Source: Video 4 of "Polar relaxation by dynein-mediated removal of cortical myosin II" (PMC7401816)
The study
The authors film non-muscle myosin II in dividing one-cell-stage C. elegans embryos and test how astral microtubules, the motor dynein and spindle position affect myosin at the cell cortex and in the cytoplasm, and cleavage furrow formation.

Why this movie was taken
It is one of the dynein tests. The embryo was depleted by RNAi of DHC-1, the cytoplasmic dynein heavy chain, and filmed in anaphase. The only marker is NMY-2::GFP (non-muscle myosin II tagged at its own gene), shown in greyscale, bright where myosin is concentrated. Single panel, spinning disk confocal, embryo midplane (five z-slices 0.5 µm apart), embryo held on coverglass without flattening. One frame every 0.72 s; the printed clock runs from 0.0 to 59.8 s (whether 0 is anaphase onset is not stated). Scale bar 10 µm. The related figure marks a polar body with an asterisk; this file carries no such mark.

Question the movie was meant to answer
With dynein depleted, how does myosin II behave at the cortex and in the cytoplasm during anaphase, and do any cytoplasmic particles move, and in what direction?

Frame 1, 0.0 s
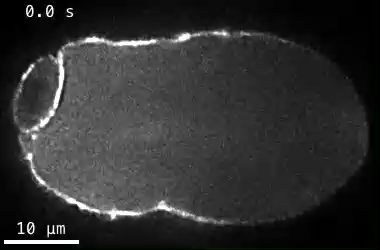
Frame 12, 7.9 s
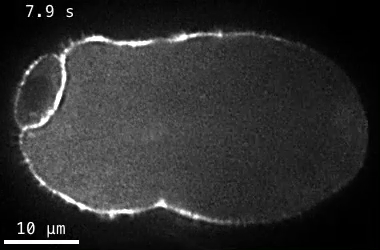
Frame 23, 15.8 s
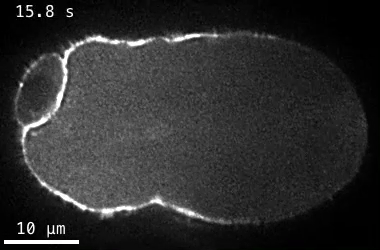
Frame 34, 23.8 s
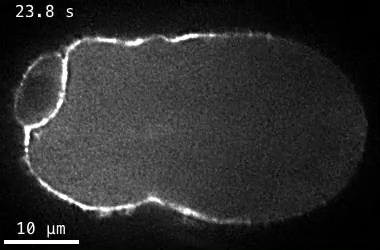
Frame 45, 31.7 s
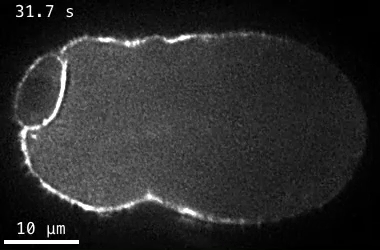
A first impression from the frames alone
The longer-lasting soft myosin patch lies in the plane where the displaced furrow forms. Seen: a faint, diffuse NMY-2 patch a few micrometres wide stays on the long axis near the fold plane while the posterior-pole patch fades. The two folds later align at nearly this axial position. Established: strong dynein loss blocks pronuclear migration and centrosome separation, so the maternal pronucleus can stay anterior while the spindle forms around paternal chromatin at the posterior. Inference: the patch may mark maternal chromatin or an acentrosomal microtubule array that helps place the furrow. This would be an alternative to posterior asters alone pushing the furrow forward. The patch is near the noise and has no identity marker, so the match in position could be chance.

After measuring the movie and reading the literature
Myosin haze near furrow, probably leftover spindle haze
In one worm embryo lacking the motor dynein, a faint cloud of myosin near the displaced cleavage furrow is real and probably is the usual myosin haze of the spindle region, but nothing in the film shows that it places the furrow.

The claim that the patch helps place the furrow needs three tests: chromatin and microtubule markers, a midzone depletion, and furrow position against patch position in many dynein-depleted embryos. None can be run on this file. What can be measured partly speaks against a tight link. The patch centre drifts posteriorly from x=156 to 164 by frame 56, while the lower fold moves anteriorly from 161 to 148. The final furrow, near x=143.5 at 38% of embryo length, meets the patch's anterior edge, 1.7-2.7 um from its centre. This is 1 of 1 dhc-1(RNAi) movies.

The patch itself is real. Its contrast starts at 0.147 against a null of -0.01 +/- 0.028 at 54 other positions, and fades to the null limit by the end. It is a tilted streak of about 4 by 2 um on a weaker axial ridge. It outlasts the posterior-pole patch modestly, with a half-life of 39 s against 30 s.

Its likely identity is ordinary. Myosin II haze in the spindle region appears in 4 of 4 other NMY-2::GFP movies measured, fades through anaphase in two, and lies between dark chromosome bars in lin-5. The paper says myosin is on the metaphase spindle, and Fig. 4C marks chromosomes within such a haze. Fig. 2B shows this embryo with two arrowheads under the two ends of the streak; in the lin-5 panel the same arrowheads point to chromosomes. The legend leaves them undefined, so reading them as chromosomes is inference. Against it, bars as dark as those in lin-5 would have been detected at the patch ends and are not there; fainter ones could be missed. Maternal origin of any chromatin is untested.

The nearest outside paper I opened, PMC9799973, offers a rival for the furrow: posterior asters and anterior flow make an anterior furrow at the boundary of high and low cortical myosin, and dhc-1 depletion gives a collapsed posterior spindle with enhanced ECT-2 asymmetry. This does not fit perfectly here, because cortical myosin stays bright for several micrometres behind the fold.

Verdict: patch and longer life seen in one embryo; furrow match approximate; cause untested. Left as new is only that approximate match. The haze is of a kind already in the source paper, whose figure brackets it, so the finding is of low interest until dhc-1(RNAi) embryos are filmed with histone and tubulin markers.

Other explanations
Furrow position (cause untested in all cases):
1. Edge of the anterior myosin-rich cortex sets the furrow and the patch is incidental (about 55-60%). FOR: PMC9799973 describes posterior spindles driving anterior flow and an anterior furrow at the high/low myosin boundary, and enhanced ECT-2 asymmetry in dhc-1 embryos with a collapsed posterior spindle; here folds exist from frame 1 and the lower one moves anteriorly while the patch does not. AGAINST: cortical myosin is still about 150-210 grey levels at x=180-200, behind the fold, and falls to about 40 only beyond x=260 at the lower side, so the fold is not at the edge of the bright cortex.
2. Anterior chromatin or a midzone there helps place the furrow (about 20%). FOR: rough axial match, arrowheads. AGAINST: offset, opposite drifts, no bars, n=1.
3. Chance: a +/-2 to 2.7 um window on a 48 um axis is 8-11% if uniform, and the match was chosen after the fact (inference).
Patch identity:
4. Acentrosomal microtubule array without chromosomes: not excluded, no tubulin marker (about 15%).
5. Noise, illumination or compression as the whole patch: under 5% (4-5 sd above null, decays), though the axial ridge contributes.
6. Polar-body or meiotic remnant in the cytoplasm: about 5%.

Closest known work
PMC7401816 (source, opened): spindle-associated NMY-2 and arrowheads beside the patch in Fig. 2B; no link to furrow position found.
PMC9799973 (opened by passages), nearest outside paper: dhc-1 depletion gives a collapsed posterior spindle and enhanced ECT-2 asymmetry; zyg-9 or persistent katanin gives an anterior furrow at the myosin boundary, plus a midzone furrow at the posterior. Same: posterior asters with anterior contractility. Differs: passages read do not mention an anterior chromatin patch.
PMC9273622 (opened by passages): proteins and dextran accumulate in the nuclear/spindle region after nuclear envelope breakdown; myosin is not mentioned in the passages returned.
Left as new: only the approximate axial match of haze and furrow in one embryo. Gönczy 1999 and Werner 2007 were not opened.

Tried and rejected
First fold tracker and the apex finder in a check disagreed (frames 1-14: 147 in a check, against about 160); replaced by an outer-edge tracker with bootstrap, which agrees with a check for the lower fold. Automatic ellipse fit inflated by the axial ridge. Null strips in a check included bright cortex; replaced in a check. Dark-spot search finds lin-5 bars but nothing above other spots in dhc-1; injected-bar test shows lin-5-like bars are absent at the patch ends. My earlier judgement that the longer life was weak was changed by the half-life fit. Nine literature searches returned no title or abstract opening on this patch. Not run because impossible here: chromatin and tubulin markers, midzone depletion, correlation across dhc-1 embryos.

